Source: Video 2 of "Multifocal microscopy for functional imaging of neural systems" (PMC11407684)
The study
The authors build a microscope add-on, based on a diffraction grating with colour correction, that places nine focal planes side by side on one camera so that a volume is recorded in a single exposure. They test it on neural cultures, zebrafish larvae and other samples.

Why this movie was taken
It tries the method on a fast process other than neural activity. The tail of an agarose-embedded zebrafish larva is filmed in brightfield (greyscale, no fluorescent marker) with a 4x objective at 100 frames per second, the camera readout limit. Genotype and age are not stated. For this objective the design spacing between neighbouring planes is 115 µm, and each plane covers about 1.2 x 1.2 mm. The movie has two panels side by side, without labels; they are probably two of the nine planes, taken at the same time, but which depths they show is not stated. No clock or scale bar is visible in the frames supplied, and whether every recorded frame is included is not stated.

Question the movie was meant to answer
Can moving blood cells be seen in the tail at each depth, and if so, where and how do they move?

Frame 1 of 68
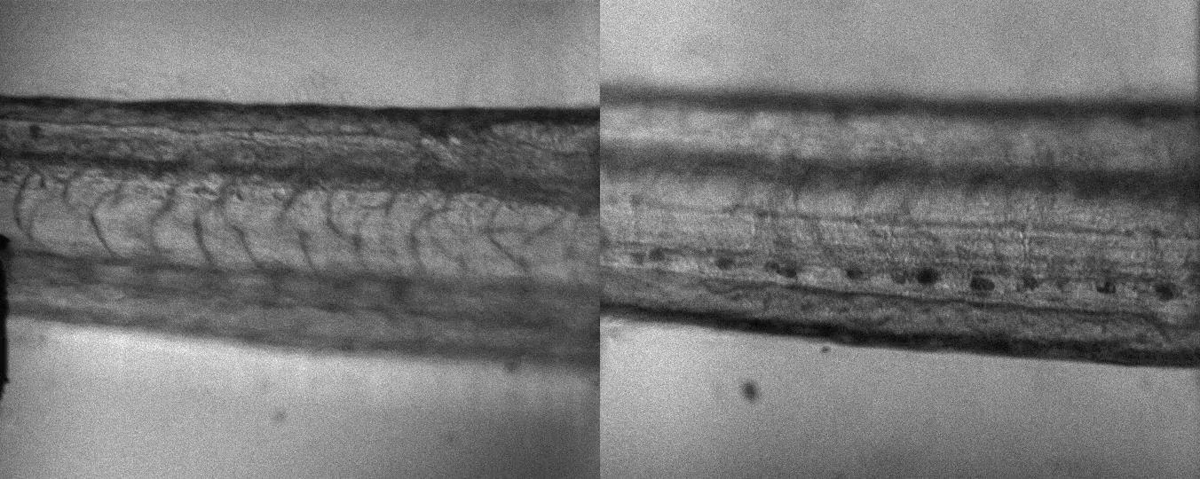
The system is the trunk-tail circulation of a zebrafish larva, a closed loop running alongside the notochord. In zebrafish generally, the heart drives nucleated red cells tailward through the caudal artery just ventral to the notochord. They return through the caudal vein beneath it, with finer intersegmental vessels crossing the muscle between somites. Arterial flow surges with each beat, usually two to three per second, while venous flow is smoother. The experiment asks whether unlabelled blood cells betray these vessels by their movement at two depths.

In the left panel the notochord is in focus: curved partitions cross a clear rod, the boundaries of the large, fluid-filled vacuolated cells that stiffen the tail. The right panel probably lies nearer one flank, where fine lengthwise lines suggest muscle fibres. The evenly spaced row of compact, dark bodies there is most likely melanophores. The bands flanking the notochord should hold the spinal cord on one side and the axial vessels on the other, but I cannot yet say which is which.

The tail looks straight and intact. No blood column stands out, and a single frame cannot show whether blood is flowing.

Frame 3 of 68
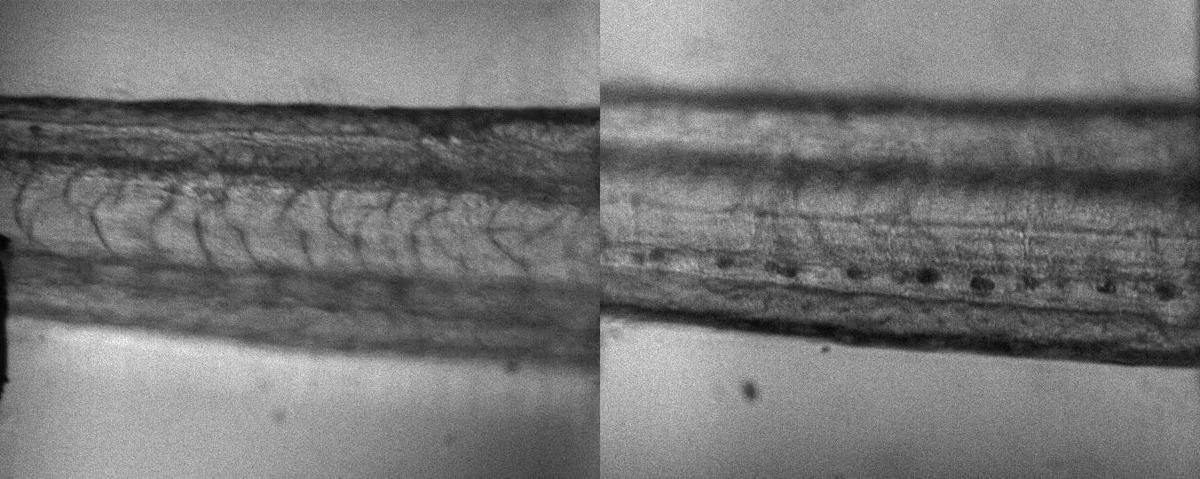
Blood is already moving at both depths while the tail's solid tissues hold still. At the notochord depth, dark and light clumps of red cells run along the notochord's grainy margin toward the narrower end of the body, about 3.2 mm/s at the assumed scale. A second stream, farther from the notochord, runs the opposite way at about 1 mm/s. The fast stream beside the notochord is what the caudal artery should look like, and the slower, opposite one the caudal vein. This makes the grainy margin ventral, and the narrow end the tail.

At the other depth, a single red cell slides through a narrow crosswise vessel toward the ventral side, bending light into a bright core with dark rims. Such a vessel is an intersegmental one, and ventral flow makes it a vein. Another cell moves tailward beside the dark-body row, in a lengthwise vessel on the dorsal side, probably the dorsal longitudinal anastomotic vessel. The dark bodies stay fixed, which fits melanophores settled in tissue.

If no frames were skipped, only about 20 ms has passed, so pulsation cannot be judged.

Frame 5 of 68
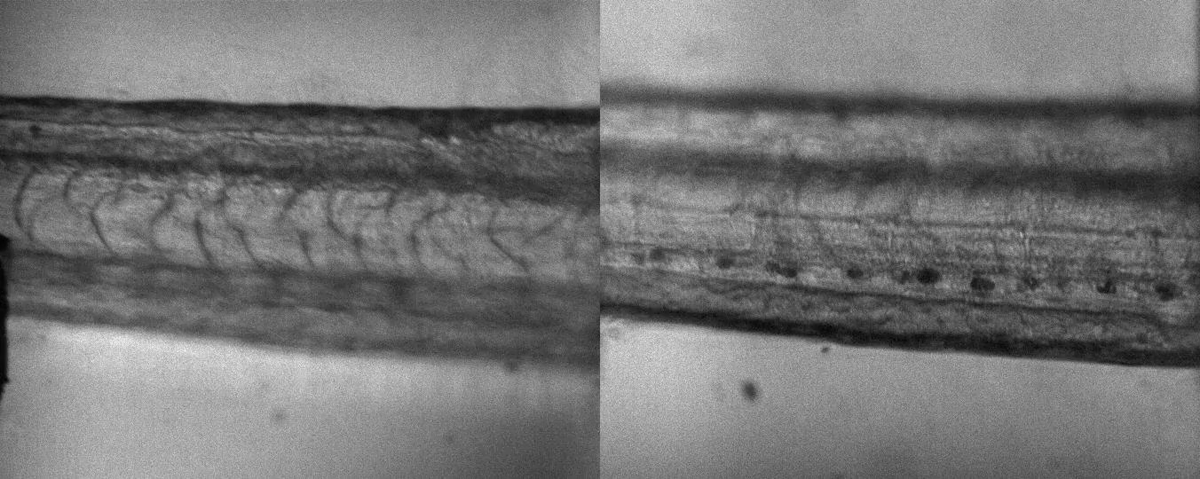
Red cells stream along an axial vessel at the depth where the notochord is in focus. Along the notochord's bright, grainy margin, small dark clumps shift over consecutive frames, all toward the body's narrower end, while the notochord cell boundaries beside them stay fixed.

The shift is roughly 32 µm per frame, about 3.2 mm/s at the assumed scale if no frames were skipped. That is brisk for a larva: in the dorsal aorta 0.3–1.5 mm/s is typical at 2–5 days (PMC9598615). Either this is a systolic surge in a large fish or the scale is overestimated. Tailward flow next to the notochord is as expected in the caudal artery, and the slower stream beyond it, still running headward at about 1 mm/s, fits the vein. More frames are needed to see whether the artery slows with the heartbeat.

At the other depth, the single red cell continues ventrally through its intersegmental vessel at roughly 0.6 mm/s, and the cell in the dorsal lengthwise vessel continues tailward. The melanophores remain in place. The two axial streams can also be made out there, blurred, because they lie out of focus.

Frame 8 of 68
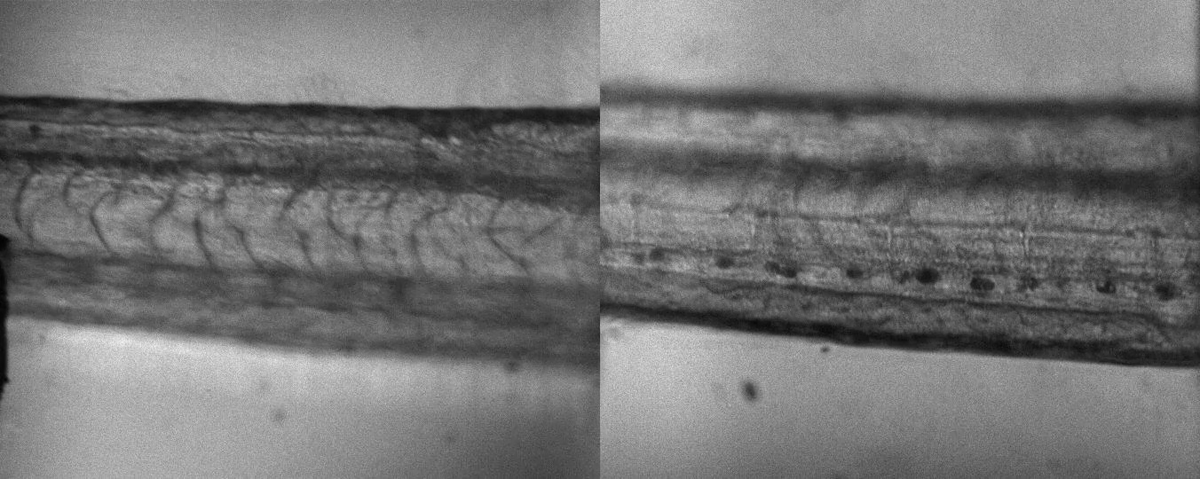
Blood keeps flowing tailward in the artery along the notochord margin, still slightly above 3 mm/s at the assumed scale, while the neighbouring notochord cell boundaries stay fixed. That contrast rules out body movement, because a muscle twitch would shift the boundaries too. Red cells, which absorb and scatter light, travel as longer dark trains separated by paler stretches with fewer cells. The trains show the same direction and speed as the fine clumps, so neighbouring cells have not been confused.

The vein, on the far side of the artery from the notochord, carries its cells headward at about 1 mm/s. The hazier band on the notochord's other side shows no travel, as expected if it holds the spinal cord and dorsal tissue.

At the melanophore depth, the red cell nears the ventral end of its intersegmental vessel and starts to blur, so it is probably leaving the focal plane toward the axial vein. The cell in the dorsal vessel moves on tailward at about 0.75 mm/s. If no frames were skipped, about 30 ms passed, too little of a heartbeat to judge pulsation.

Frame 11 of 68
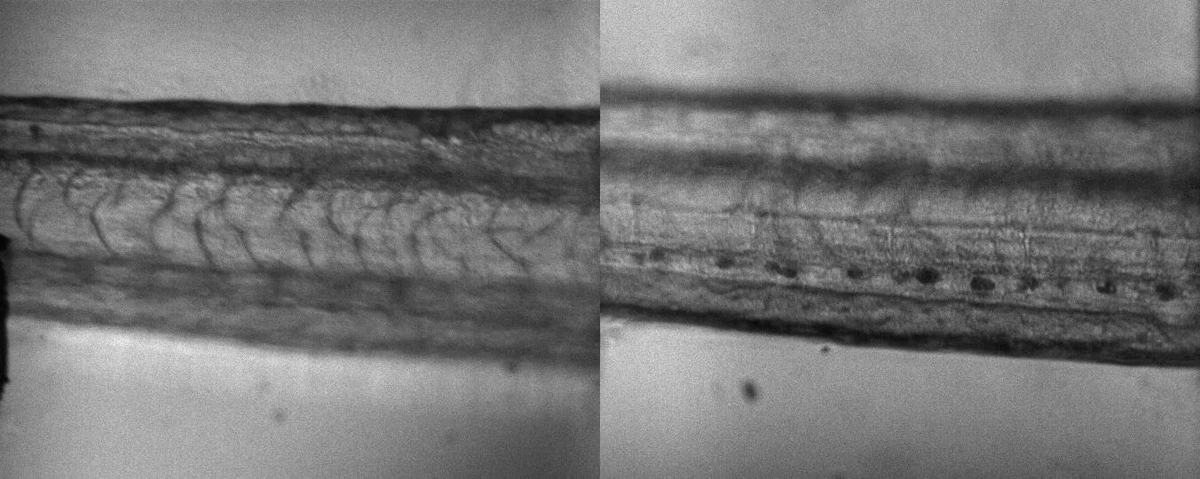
The artery runs at about its fastest so far, some 3.4 mm/s at the assumed scale, and the vein keeps its steady 1 mm/s in the opposite direction. Over this 30 ms or so, if no frames were skipped, the solid tissues stay still. Another red cell bends out of an intersegmental vessel obliquely toward the axial vessels at the notochord depth.

At the depth with the sharp muscle lines, the red cell in the dorsal vessel reaches the tailward end of its run and rounds a tight bend. A second cell appears farther headward in the same vessel system, and cells gather where that vessel meets the intersegmental vein just emptied. This dorsal vessel runs beside the probable melanophores, so their row is probably the dorsal stripe.

The speed needs a caution: at the scale assumed, the notochord would be roughly 170 µm thick, broad for a young larva. The moving red cells would be some 20–35 µm long, although zebrafish red cells measure about 10 by 7 µm (PMC10721208). Blur explains part of this, but the scale, and with it every speed, is probably overestimated about two- to threefold.

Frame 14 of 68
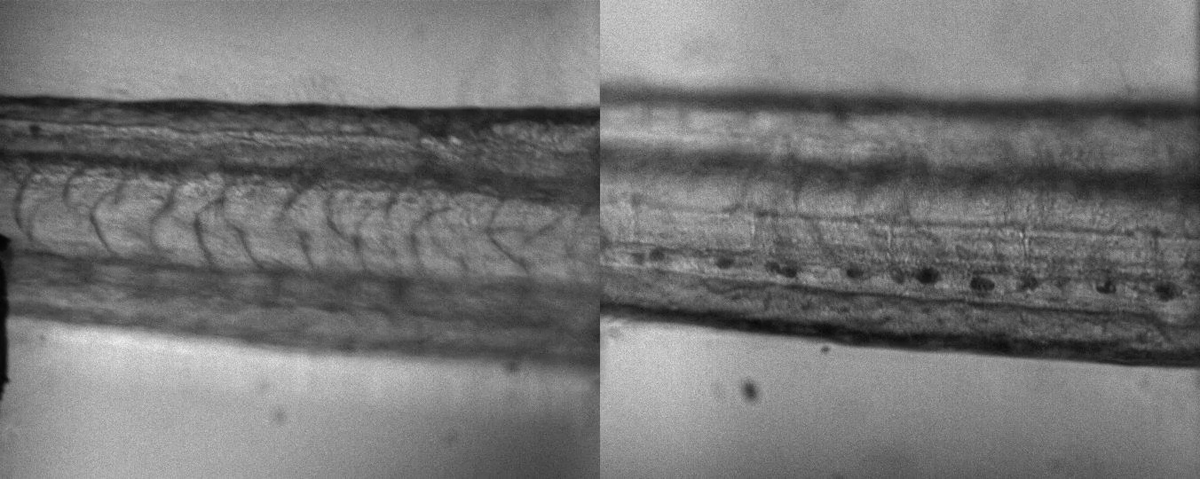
Red cells take different routes through the dorsal network at the muscle-line depth. The cell that rounded the bend now turns back headward along a parallel limb, stretched into a thin streak as it squeezes into the narrower channel. A second cell moves headward in the dorsal vessel at about 0.8 mm/s at the assumed scale, and two cells turn against each other at a junction above an intersegmental vein. None has entered the in-focus intersegmental vessels yet. At the notochord depth, arterial flow stays above 3 mm/s tailward and the vein flows headward.

The still tissue shows the tail's segmentation. Short, bright crosswise lines recur at even intervals above the melanophore row, probably myosepta between neighbouring muscle blocks, and the intersegmental vessels repeat at a similar spacing.

At the assumed scale, the lines lie roughly 270 µm apart, whereas segments in young larvae are typically nearer 100 µm. Like the broad notochord and oversized red cells, this points to an overestimated scale, so the ratios between speeds are safer than the speeds themselves.

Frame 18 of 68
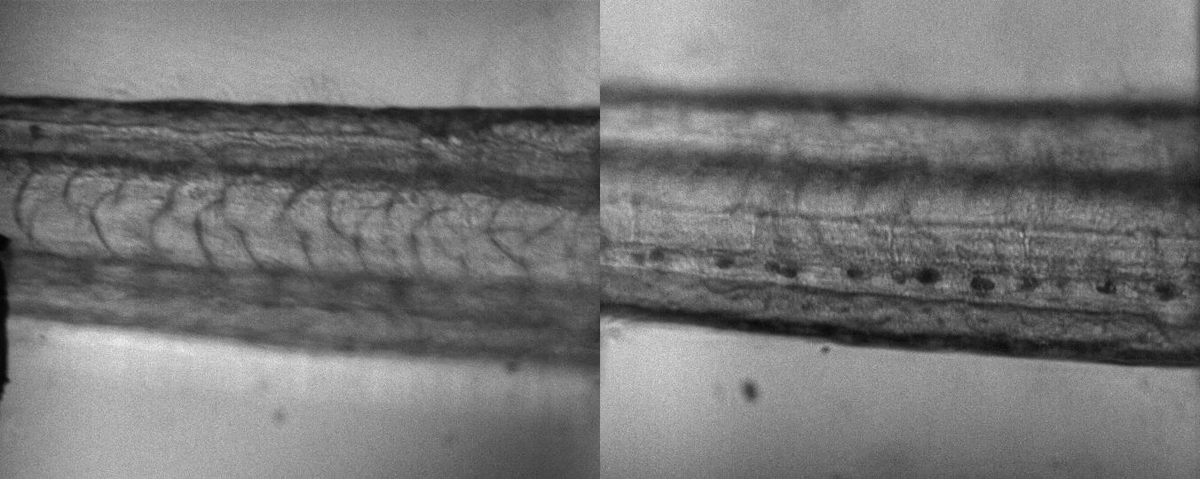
A red cell leaves the dorsal vessel and enters the intersegmental vein at the melanophore depth. It turns the corner at the junction and stretches lengthwise to fit, then slides ventrally along the crosswise channel. Its partner stays at the junction for the moment, so cells pass in single file. The cell on the headward limb of the bend continues as a faint streak, and the second cell in the dorsal vessel keeps moving headward toward the same junction. The melanophores, notochord walls and muscle lines hold still.

Arterial flow along the notochord margin has begun to slow, from about 3.4 to 3.1 mm/s at the assumed scale, while the vein stays close to 1 mm/s. Some 170 ms have passed since the start if no frames were skipped, roughly a third to a half of a typical larval beat, so this probably marks the end of systole.

The melanophore row lies on the notochord's opposite side from the artery and vein and follows the dorsal vessel, so it is probably the dorsal stripe; the grainy margin remains ventral.

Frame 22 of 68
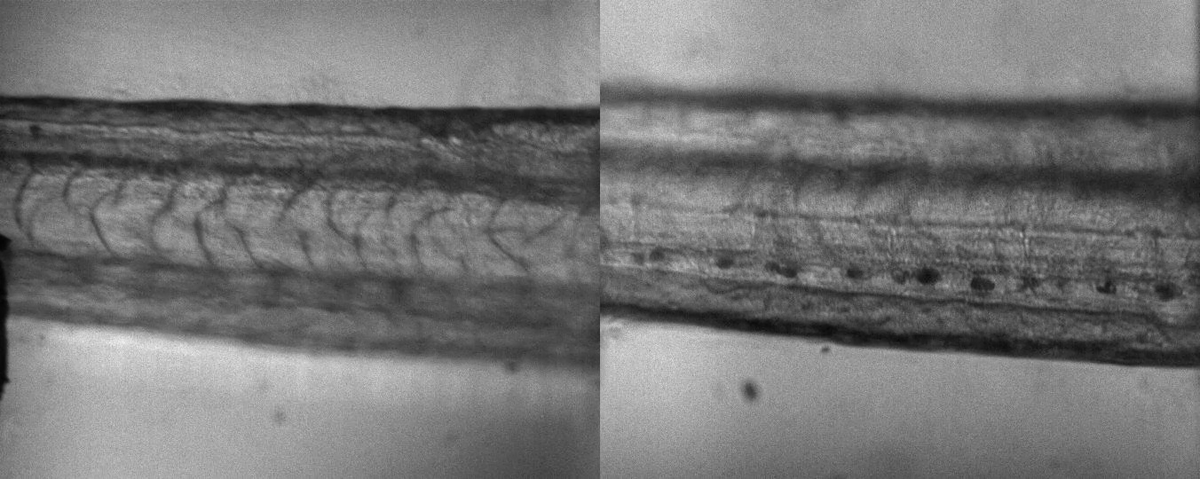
The artery keeps slowing over these four frames, to about 2.8 mm/s at the assumed scale, while the vein runs headward at a little over 1 mm/s. Such damping is expected: pulsation is strong in arteries and weak in veins. At the melanophore depth, the stretched red cell slides ventrally through its intersegmental vein at about 0.7 mm/s, leaving the fixed muscle and myosepta undisturbed. The cell on the headward limb of the bend approaches the next intersegmental vessel, and a new cell sets off headward in another stretch of the dorsal vessel. At the junction, a faint streak moves away headward, probably the waiting cell pushed into the neighbouring segment.

The still tissue suggests how the tail lies. The ventral body edge and axial vessels are sharp at the notochord depth, while the dorsal edge and dorsal vessel are sharp at the melanophore depth. The larva is therefore probably rolled about its long axis. My earlier reading of the second plane as simply nearer one flank is too simple: it also brings the dorsal vascular network into focus.

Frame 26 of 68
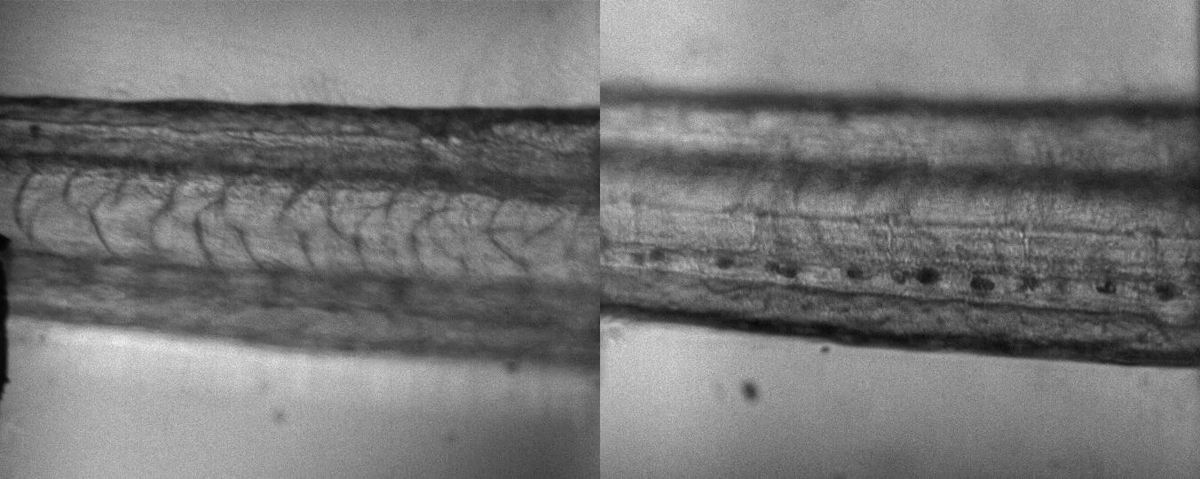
Two red cells now occupy neighbouring intersegmental vessels at the melanophore depth, both moving ventrally. The cell that came round the dorsal bend turns a sharp corner into one of the bright crosswise lines: it first lies along the body, then slants, then points down the vessel. A vessel thus runs along that line, as intersegmental vessels follow the myosepta in zebrafish. Having watched the cell since the start, I can give its route: tailward in the dorsal vessel, round a hairpin, back headward, and down an intersegmental vein.

The cell one segment headward continues toward the notochord's dark ventral border at about 0.7 mm/s at the assumed scale. The melanophores and myosepta beside both cells do not move, so neither a twitch nor a focus shift is involved.

In the dorsal vessel, the cell pushed headward from the junction comes to a stop, while others keep moving toward the head. In the axial vessels, arterial flow has fallen to about 2.6 mm/s and the vein holds near 1.2 mm/s, probably as the heart relaxes.

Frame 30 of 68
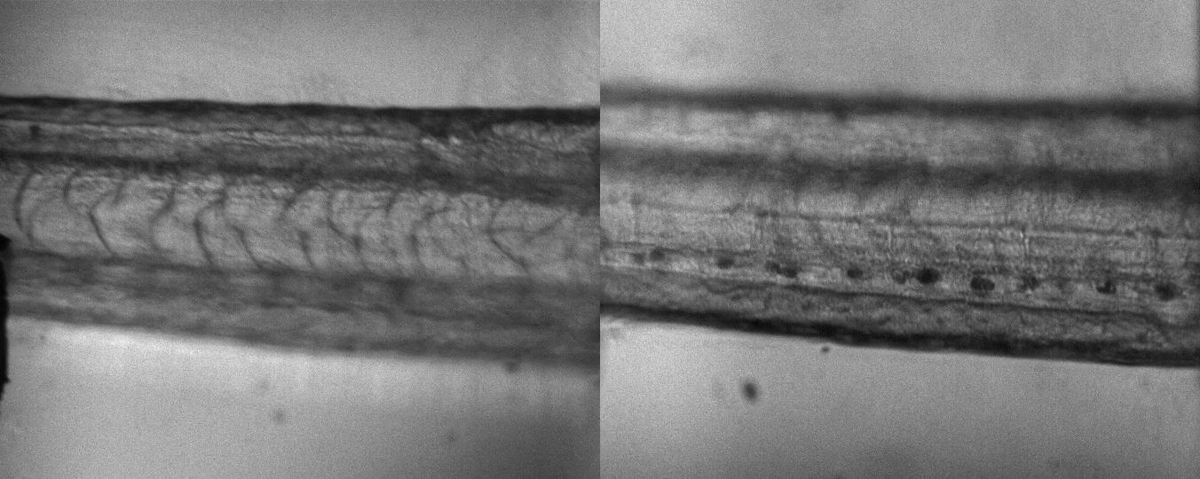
Single red cells pass through several intersegmental vessels at once. At the melanophore depth, the newly entered cell moves down its vessel, while the cell one segment headward reaches its vessel's ventral end and curves out of focus toward the axial vessels. A third appears in a more headward vessel, coming obliquely from the artery's side, the start of an upward, arterial course. In the dorsal vessel, another cell moves headward at close to 1 mm/s at the assumed scale. The cell stopped beside the junction now begins to return toward it, so flow in this connecting stretch reverses, as it can where a vessel lies between two outlets of nearly equal pressure.

At the notochord depth, a long dark train of red cells passes tailward along the ventral margin at about 2.6 mm/s, with fixed notochord cell boundaries crossing it. The vein runs headward beyond it. The ventral stretch of an intersegmental vein is sharper at this depth, with a cell hanging near the artery's edge. The band on the notochord's dorsal side shows no travel.

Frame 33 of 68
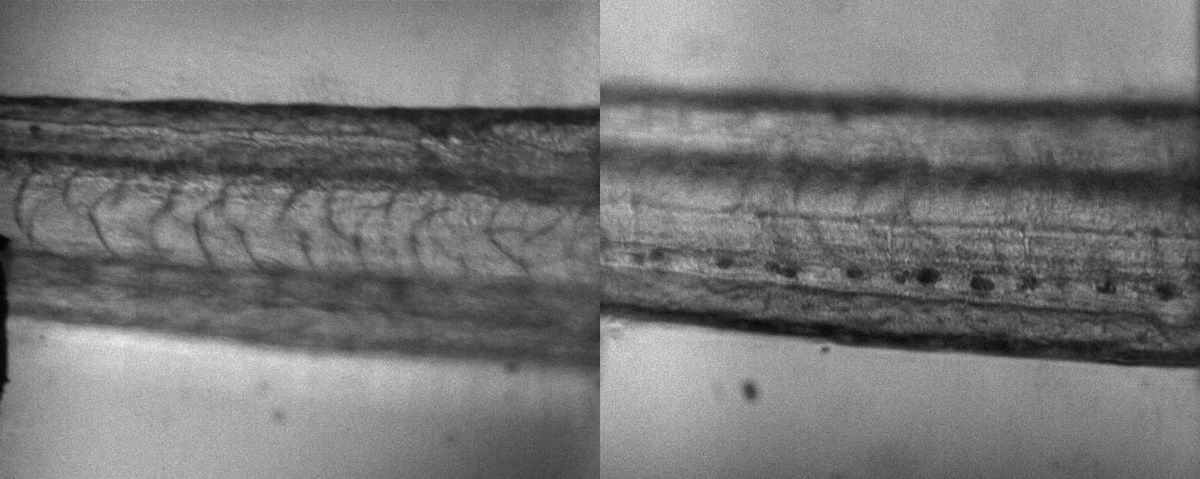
The artery goes on slowing, to about 2.5 mm/s at the assumed scale, roughly a quarter below the fastest flow seen. Its red cells still stream tailward along the notochord margin while the notochord cell boundaries and broader bright patches keep their places. The margin is therefore a vessel overlapping fixed tissue. The vein flows headward at about 1 mm/s with little change.

At the melanophore depth, the cell in the middle intersegmental vessel continues ventrally at about 0.5 mm/s. Two cells in the dorsal vessel approach the same junction from opposite directions, which shows that this intersegmental vein drains both neighbouring segments. At the notochord depth, the red cell at the ventral end of that vein slips beside the artery. Its place and timing match the cell that went out of focus at the other depth, so the two planes follow one vessel.

Roughly 320 ms have elapsed, if no frames were skipped, with one smooth deceleration. That fits the diastolic part of a beat.

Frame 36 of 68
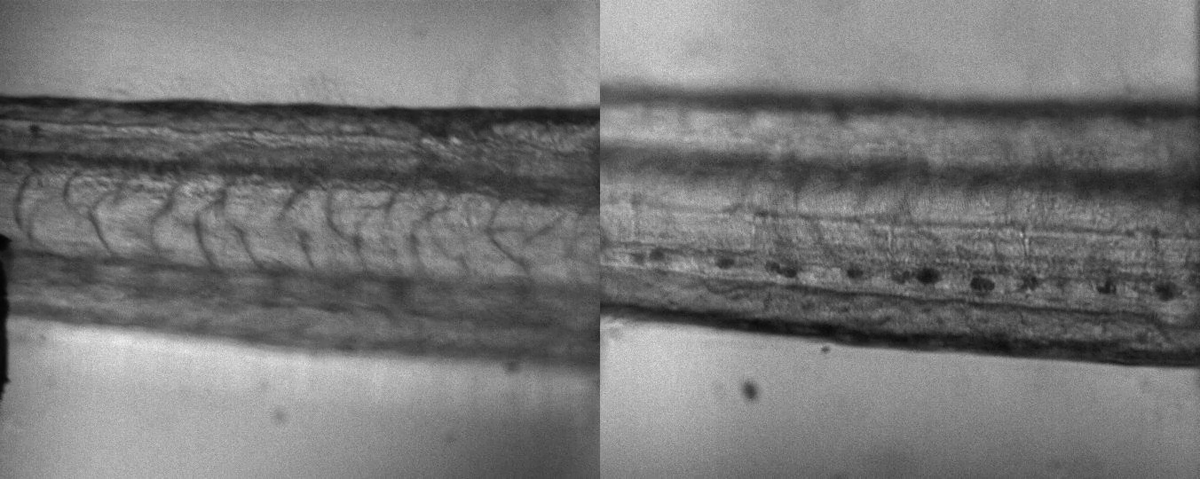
Blood drains from an intersegmental vessel past the artery toward the vein at the notochord depth. A single dark red cell reaches the notochord margin and passes the arterial stream without being swept tailward. It must therefore lie in a separate vessel in front of or behind the artery, as a venous intersegmental vessel should. The artery itself has slowed to about 2.3 mm/s at the assumed scale.

At the melanophore depth, the two cells in the dorsal vessel close to within about two cell lengths of each other at the junction. The cell in the middle intersegmental vessel moves ventrally, and the one in the more headward vessel turns from its oblique entry to run dorsally, confirming an arterial vessel. In zebrafish, arterial and venous intersegmental vessels are about equally numerous (PMC6294260).

The body's solid tissues hold still. One crosswise line nearer the frame's edge, probably another myoseptum, carries no cell. A lengthwise dark line, possibly the horizontal myoseptum, changes abruptly at this boundary, which supports reading the crosswise lines as segment borders.

